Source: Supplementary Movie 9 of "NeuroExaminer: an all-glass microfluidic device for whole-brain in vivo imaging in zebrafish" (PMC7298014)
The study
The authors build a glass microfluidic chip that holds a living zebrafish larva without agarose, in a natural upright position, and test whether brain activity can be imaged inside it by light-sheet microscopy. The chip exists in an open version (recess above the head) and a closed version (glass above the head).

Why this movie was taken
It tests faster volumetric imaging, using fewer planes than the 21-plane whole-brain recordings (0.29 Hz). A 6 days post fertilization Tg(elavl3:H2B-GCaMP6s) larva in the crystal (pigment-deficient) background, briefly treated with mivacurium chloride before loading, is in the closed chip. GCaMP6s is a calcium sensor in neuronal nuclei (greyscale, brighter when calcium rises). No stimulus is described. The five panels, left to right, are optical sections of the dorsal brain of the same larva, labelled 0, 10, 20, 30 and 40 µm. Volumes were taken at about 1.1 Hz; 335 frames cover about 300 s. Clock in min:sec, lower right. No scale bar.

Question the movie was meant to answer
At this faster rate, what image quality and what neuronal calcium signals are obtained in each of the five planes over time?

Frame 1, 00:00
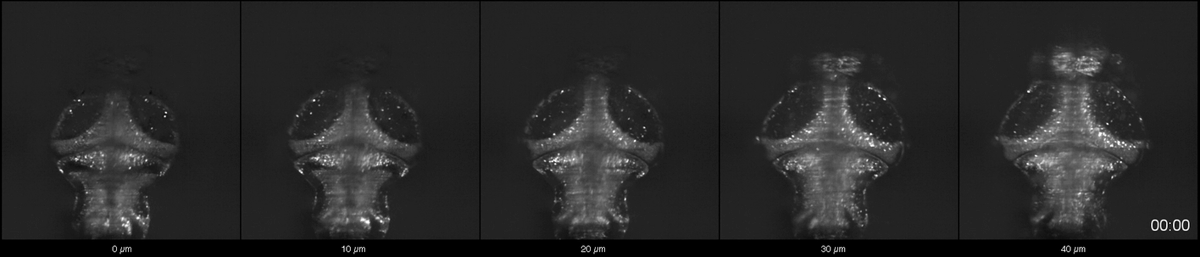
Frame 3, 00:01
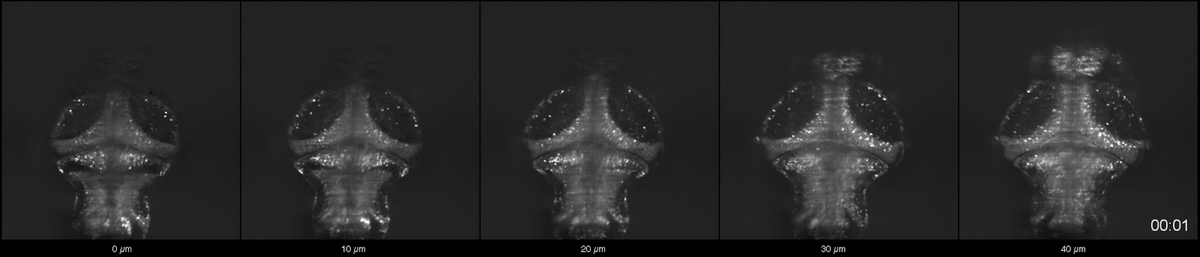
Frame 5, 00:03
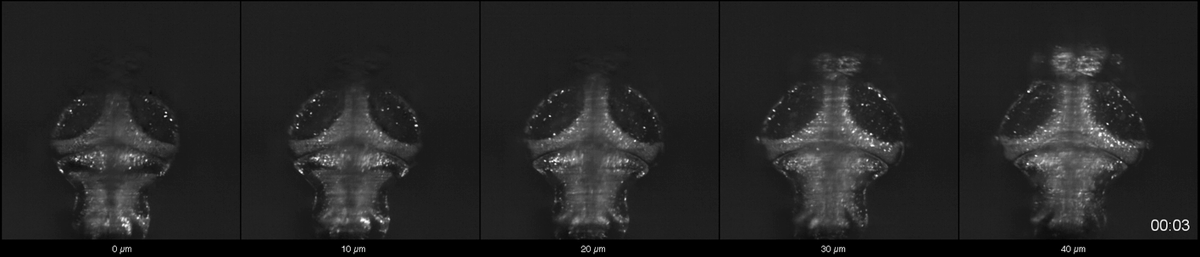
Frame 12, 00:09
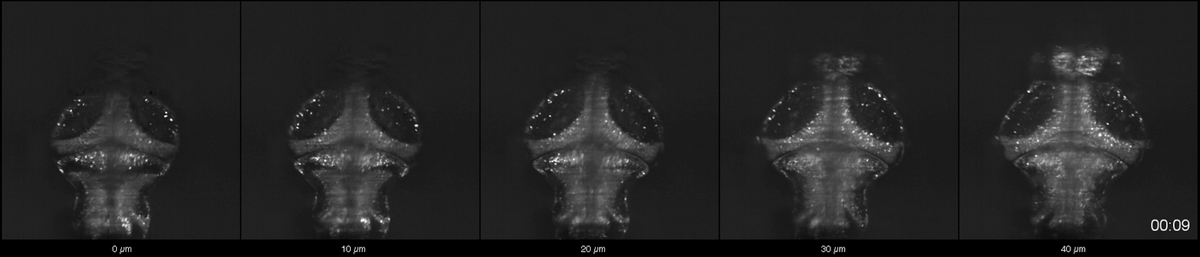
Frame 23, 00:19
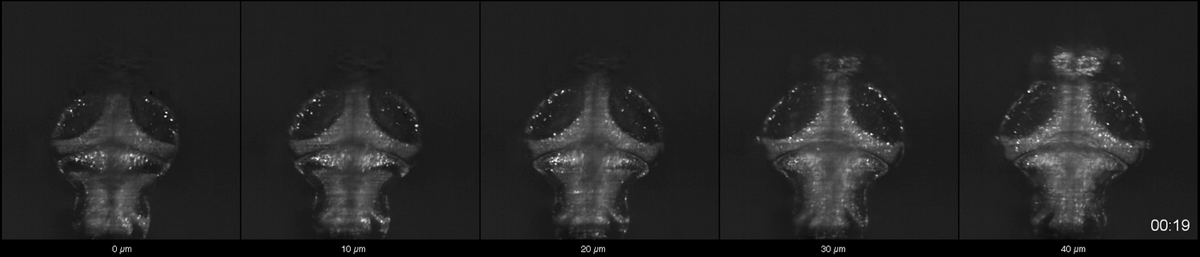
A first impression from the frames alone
A superficial caudal hindbrain cluster runs opposite to the deeper medial ensemble and starts to fall before each later burst. In the frames and notes, the one-sided caudal cluster is high between medial bursts (about 00:40, 01:26, 02:00, 02:38, 03:22, 04:13) and low during them. From the second burst on, its decline starts before the medial nuclei rise, and in one cycle it begins to recover while the column is still bright. The opposite signs exclude illumination and bleaching as causes. Slow nuclear GCaMP clearance can lengthen a fall but cannot make it precede the burst. Inference: the cluster may be a gate, an off-state population or a separate phase of one slow rhythm, under opposing shared drive rather than inhibited by the column alone. A spontaneous dorsoventral opposition within the hindbrain differs from the left-right alternation usually described for anterior hindbrain. The limit is about seven cycles in one larva.

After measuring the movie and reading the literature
Paired hindbrain cell clusters active between neural bursts
In a resting larval zebrafish, a small pair of cell groups at the back of the brain was dim at seven of nine slow hindbrain bursts and bright in most of the pauses, and a second recording showed the same at eight of nine bursts.

Two limits come first. Nothing here records swimming, identifies the cells or perturbs them, so gating is untested. And the claim that the cluster falls before each burst came out only borderline when tested.

What is seen is an alternation. A compact caudal group of nuclei, right and left together (r = 0.89), is dim at 7 of 9 bursts of the medial hindbrain; the exceptions are two small events. It opposes the column at r = -0.72 and -0.78, in held-out halves, and in an unselected right box (-0.56), though other unselected boxes containing in-phase tissue are positive (+0.19, +0.66). Only 4 of 15 bright spots in the caudal window are strongly opposed. The alternation is clean from about frame 21 to 235. In the first 20 frames both signals fall together, and in the last 35 there is no relation. Movement, focus and haze do not explain it.

The cluster rises as the column falls in 6 of 6 cycles. Its slope is negative before 7 of 7 main onsets, including the first, but shifting the trace in time gives p of 0.03-0.16, and 5 of 7 in most traces when the window ends earlier. Deconvolution keeps the early decline, and the cluster decays more slowly than the column, so indicator clearance alone is not enough. A response that starts at burst offset and fades by itself would give the same order. At frames 245-265 the cluster was low without a large burst.

Supplementary Movie 6 shows the same paired cluster, below its mean at 8 of 9 bursts at a similar spacing, and both rhythms fade together. It may or may not be another larva. The open-chip Movie 4 did not show it.

The source paper does not report or plot the alternation in the text read or in Fig. 2 and Supplementary Fig. 2. The nearest paper opened, a preprint, describes a lateral medullary population, anticorrelated with swim vigour and spontaneously oscillatory at a fixed phase to swim initiation; another describes its GABAergic neurons suppressing swimming. I infer that this cluster is that population or its equivalent, at about 0.5. What is left as new is a regular unstimulated alternation in two recordings. Nerve recording with atlas registration would settle identity; silencing would test the gate.

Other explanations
1. Another dorsal caudal population (vagal or visceral, respiratory, or SLO-MO in the dorsocaudal hindbrain, named). For: dorsal, paired, caudal. Against: nothing here excludes it; the antiphase oscillation in print belongs to L-MO. About 0.38.

2. Two phases of one slow rhythm under shared drive. For: same period, joint fading in Movie 6. Against: nothing. Compatible with either identity; causality cannot be told.

3. Post-burst rebound that decays by itself. For: rise locked to column offset in 6 of 6 cycles, fall without a large burst at 245-265, borderline lead. Against: decay of 8-21 s is slower than the column's 4-8 s, so indicator clearance alone is not enough. It explains the timing as well as a gate does.

4. Chance alignment of two rhythms. For: few cycles, circular-shift p only 0.015, opposition absent at both ends of the movie. Against: Movie 6 repeats it in a paired caudal site. About 0.07.

5. Movement, focus, haze or bleaching. Against: checks. About 0.03.

6. Anterior hindbrain left-right oscillator. Against: both sides rise together and the site is caudal. About 0.02.

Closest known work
Nearest: PMC12889612 (opened by keyword; preprint, 2026). Same: a medullary population negatively related to swimming (map from 5 fish), spontaneously oscillating at a fixed phase to swim initiation, proposed to suppress and release motor circuits. Differs: visual task with swims recorded; its Fig. S6 was not seen, so period and position could not be compared. Left as new: only an unstimulated 22-40 s alternation in two chip recordings, with the cluster rising at burst offset.

PMC12265949 (opened). Same: L-MO persistently active after struggle-like swims, during motor inhibition. Differs: evoked by futility or stimulation; unstimulated alternation not described in the passages read.

PMC4841782 (opened). Same: spontaneous slow hindbrain dynamics. Differs: left-right alternation in the anterior hindbrain.

PMC5608914 (abstract opening only). Self-oscillating hindbrain population pacing saccades.

The original futility paper (reference 49 of PMC12265949) and the SLO-MO paper were not found.

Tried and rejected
One-sided cluster: rejected. Movement, focus, haze, bleaching: not supported. Indicator clearance as the whole cause of the early fall: not supported. Lead only from the second burst: not upheld. Opposition through the whole movie: rejected, absent in frames 1-20 and 301-335. Strong statistical lead: not upheld, shift p 0.03-0.16. Raw boxes: 10 µm right +0.19 and mirror left +0.66 in Movie 9; in Movie 6 R60 +0.88, R70 +0.89, L70 +0.60, R20 -0.44, L50 -0.39, L60 -0.18, R30 -0.14, so selection of cluster pixels matters. First Movie 6 cross-validation failed across the silent second half and held within the first 247 s. Local-background maps for Movie 4 were uninterpretable. The lead cannot be resolved in Movie 6 at about 3.4 s per frame.

